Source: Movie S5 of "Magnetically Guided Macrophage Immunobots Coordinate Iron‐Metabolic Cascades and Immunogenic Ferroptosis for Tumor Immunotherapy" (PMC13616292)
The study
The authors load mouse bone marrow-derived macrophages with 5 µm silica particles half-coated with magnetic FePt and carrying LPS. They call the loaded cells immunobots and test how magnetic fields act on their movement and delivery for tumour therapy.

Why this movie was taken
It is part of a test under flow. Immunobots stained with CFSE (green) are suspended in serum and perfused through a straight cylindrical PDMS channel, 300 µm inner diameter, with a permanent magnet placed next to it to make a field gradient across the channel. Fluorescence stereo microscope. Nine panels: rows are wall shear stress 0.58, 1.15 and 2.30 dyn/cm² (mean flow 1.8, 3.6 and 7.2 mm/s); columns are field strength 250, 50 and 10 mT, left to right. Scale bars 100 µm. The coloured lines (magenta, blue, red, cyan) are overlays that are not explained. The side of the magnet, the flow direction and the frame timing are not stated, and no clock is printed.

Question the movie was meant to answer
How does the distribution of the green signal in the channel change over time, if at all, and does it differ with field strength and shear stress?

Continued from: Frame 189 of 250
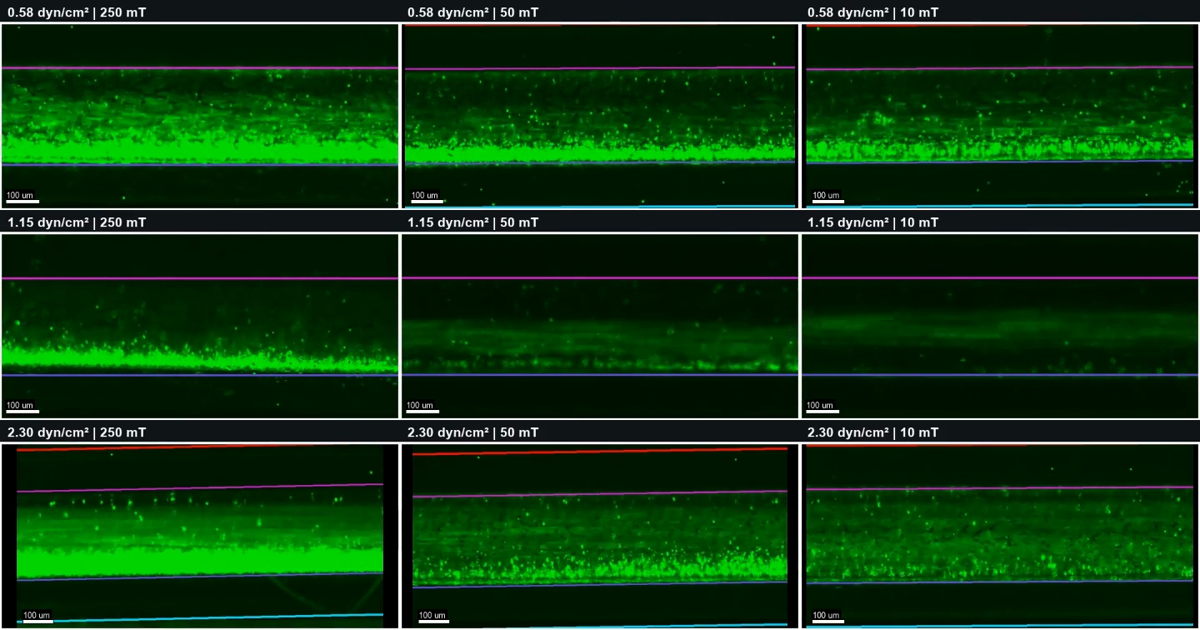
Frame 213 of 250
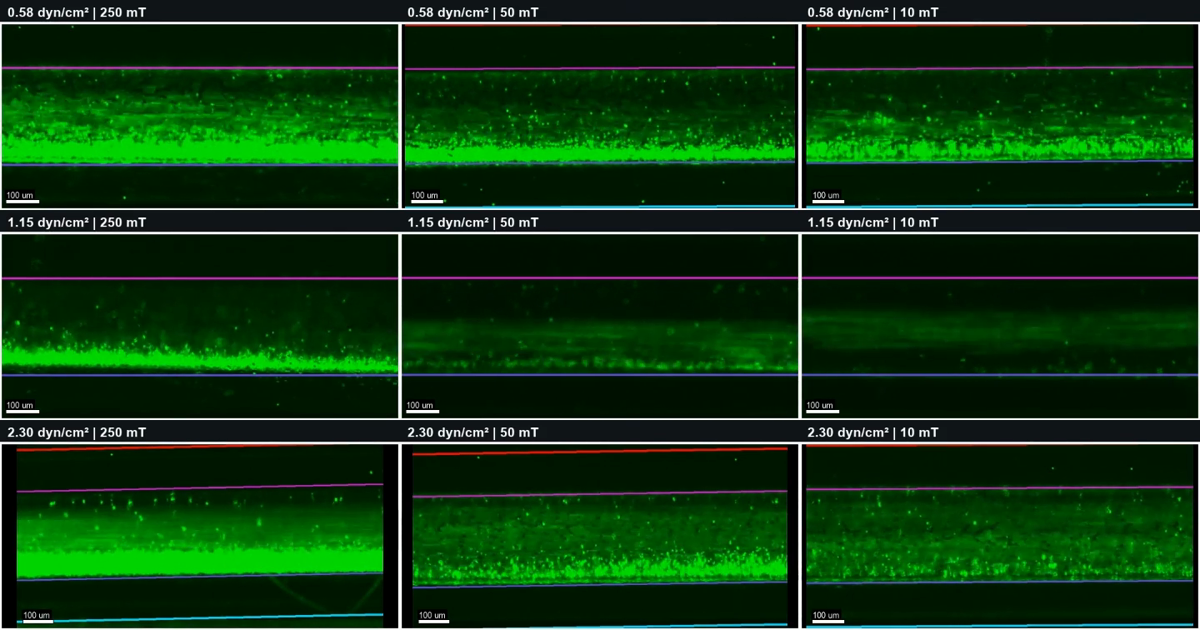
The slow phase of capture continues at 50 mT at every shear and at 0.58 dyn/cm² with 10 mT, where passing macrophages still add to the wall population. At 2.30 with 50 mT, the near-wall cells pack more closely and some upstream gaps fill in, though the layer stays densest downstream. At 1.15 with 50 mT, the wall cells form a more continuous row beneath a fluctuating stream, and some cells still creep along it before stopping. With 10 mT at 1.15, a diffuse stream of broadly similar brightness leaves the same few wall cells as at the start. As this pair shares its shear and looks comparable in supply, it is among the clearest signs here that a weaker pull captures less.

The 250 mT layers hold their depth at all three shear stresses, with slight further filling at 1.15, so shear is not visibly stripping them. At 0.58 with 10 mT, clumps join further while gaps remain. At 2.30 with 10 mT, distinct cells stay scattered and biased toward the capture wall, and the far half of the lumen stays dimmer, so any pull there is too weak to build a packed layer in the transit time available.

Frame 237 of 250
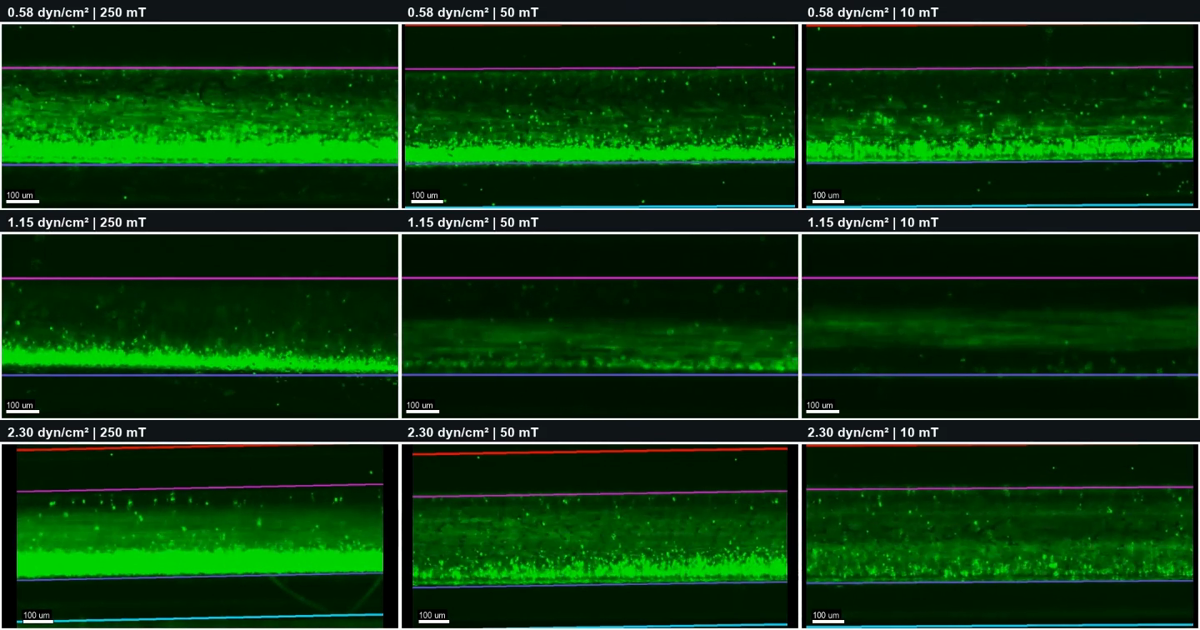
The macrophage layers at 250 mT have almost stopped visibly changing, while the weaker fields still recruit. At 1.15 dyn/cm² with 50 mT, recruitment is the fastest in the view: the wall row brightens along its length, in clumps and most strongly downstream, as the stream above it also strengthens. This matches the downstream bias at 2.30 with 50 mT, where the layer packs a little more, especially upstream; both fit a weak pull needing a longer path, though magnet position remains an alternative.

At 2.30 with 10 mT, near-wall cells hardly increase, but the far half of the lumen goes on dimming, so the signal is more one-sided without a packed layer. This could be a weak pull acting upstream, though uneven delivery or settling would look alike. At 1.15 with 10 mT, the stream wavers within the lumen while the wall gains almost no cells.

At 0.58, bands persist at every field, and the 10 mT band is now close to continuous, so slow flow probably lets even weak forces retain cells. Adhesion or settling may help, and no field-free panel separates these from magnetic pull; unequal supply also limits comparison.

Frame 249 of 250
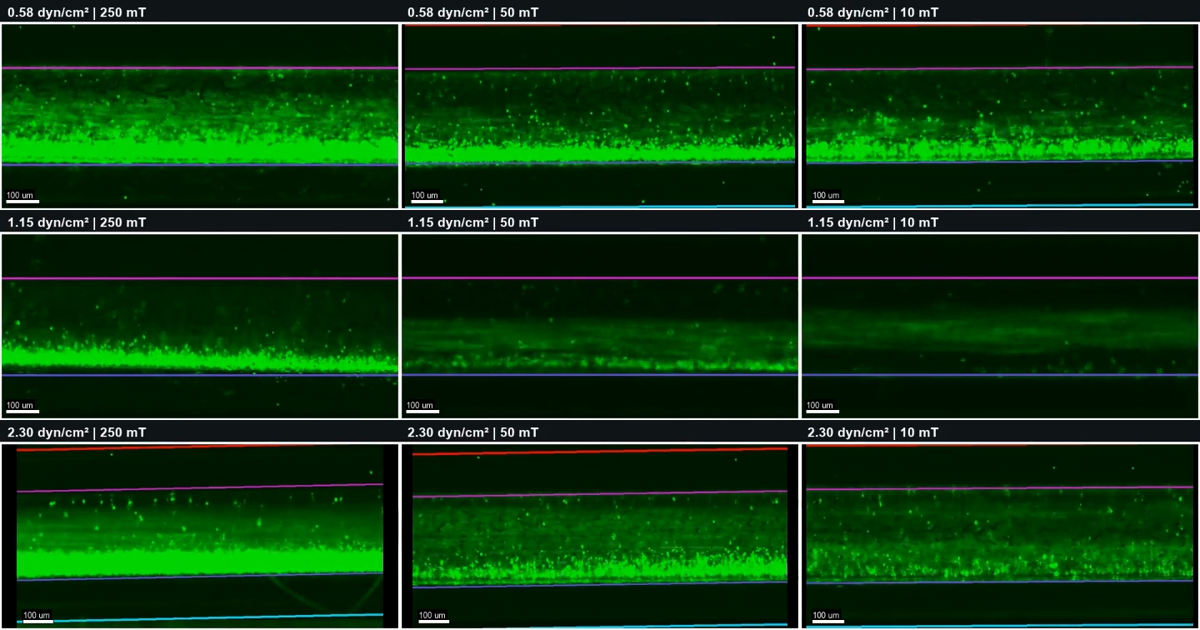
The captured macrophages end the recording held in place, with little net change at most walls. The 250 mT layers keep their depth at all three shear stresses, and at 1.15 dyn/cm² a mild taper persists beneath a dim lumen. These layers look several cells deep, so adhesion to the wall alone probably cannot hold them; magnetic attraction to the wall side and between loaded cells could, though cells spread around the curved wall would also look deep in this view.

At 1.15 with 50 mT recruitment has not levelled off: its row keeps brightening up to the last image and is now nearly continuous, densest downstream. At 1.15 with 10 mT the stream still passes without adding wall cells.

Overall, incoming cells shift from passing through the lumen to one-sided retention, earliest and strongest at 250 mT. Weaker fields build bands at 0.58, slowly at 10 mT. At 50 mT a row forms late at 1.15 and a looser layer at 2.30, while at 10 mT the wall gains nothing at 1.15 and the signal only becomes one-sided at 2.30. Unequal cell supply and no field-free control leave the size of the magnetic effect unsettled.

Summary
Flow carries the CFSE-labelled macrophages as probably passive cargo, while the field gradient should pull particle-loaded cells sideways into slower fluid near one wall, where magnetic force and perhaps adhesion resist shear. Recording starts at frame 64. Three panels (1.15 with 50 and 10 mT, 2.30 with 10 mT) are already streaming; the other six show resident cells, some with a thin wall line even at 10 mT. From frame 66, blunt fronts of new cells enter, with speeds close to 1:2:4 like the stated flows. If they move at the mean flow, the whole recording lasts only about 6 s. At 250 mT cells packed along one wall by frame 75 at 2.30 dyn/cm², and formed a nearly continuous line by frame 93 at 1.15. All three 0.58 panels built bands by frame 117. Recognisable cells then kept their places, so most were retained rather than merely slowed; at 1.15 with 50 mT, a bright cell or clump glided along the wall, slowed and stopped. From about frame 141 the 250 mT layers neared a plateau and were not visibly stripped by shear, although saturation could hide exchange. Weaker fields lagged: 10 mT at 0.58, and 50 mT at 1.15 and 2.30, kept gaining almost to the end.

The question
Partly answered. The CFSE signal shifts from the lumen to one wall, and the shift depends on both variables (compare frames 64, 75, 117, 189 and 249). At 250 mT, layers form at every shear. At 50 mT, the band is solid at 0.58; a row grows late at 1.15 until nearly continuous, and 2.30 has a looser layer. At 10 mT, 0.58 builds a band slowly, 1.15 adds almost nothing, and at 2.30 the far half of the lumen dims without a packed layer. Weaker fields thus capture later and less, and fail first in faster flow, which fits magnetic capture. The 50 and 10 mT panels at 1.15 are the fairest pair, since their streams start similarly bright. Unequal cell supply and starting states elsewhere, saturation, an unstated magnet side and no field-free panel prevent a firm causal or quantitative claim.

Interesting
1. Captured cells form upright clumps at 0.58 with 10 mT, and layers seemingly several cells deep at 250 mT. Magnetised cells may chain together, so early captures recruit later ones. Moderate-to-low confidence, since crowding and the curved wall could look alike. Test: confocal cross-sections, and compare with demagnetised particles; removing the magnet may not be enough, because magnetic nanocluster filaments elsewhere outlasted the field [PMC9503060].

2. At 50 mT the layer is deeper upstream at 0.58 but denser downstream at 1.15 and 2.30; at 250 mT it is deeper upstream, mildly so at 1.15 by the end. Strong pull or slow flow may take the best-loaded cells early, while weak pull in fast flow needs a longer path. Moderate-to-low confidence, because the magnet may sit differently between runs. Test: map the field, shift the magnet, and count particles per cell along the wall.

3. Many cells still stream past the 0.58, 250 mT band, while a few stay near the opposite wall at 2.30. Uneven loading is likely: the study's phagocytosis movie shows cells with several particles beside cells with none. Adhesion may differ too; in human macrophages LPS raises β2-integrin activation but lowers surface CR3 and CR4 [PMC7197861], and a few seconds leave little time for firm adhesion. Low confidence on mechanism. Test: sort by particle number, compare particles without LPS, block integrins, and run without a field.

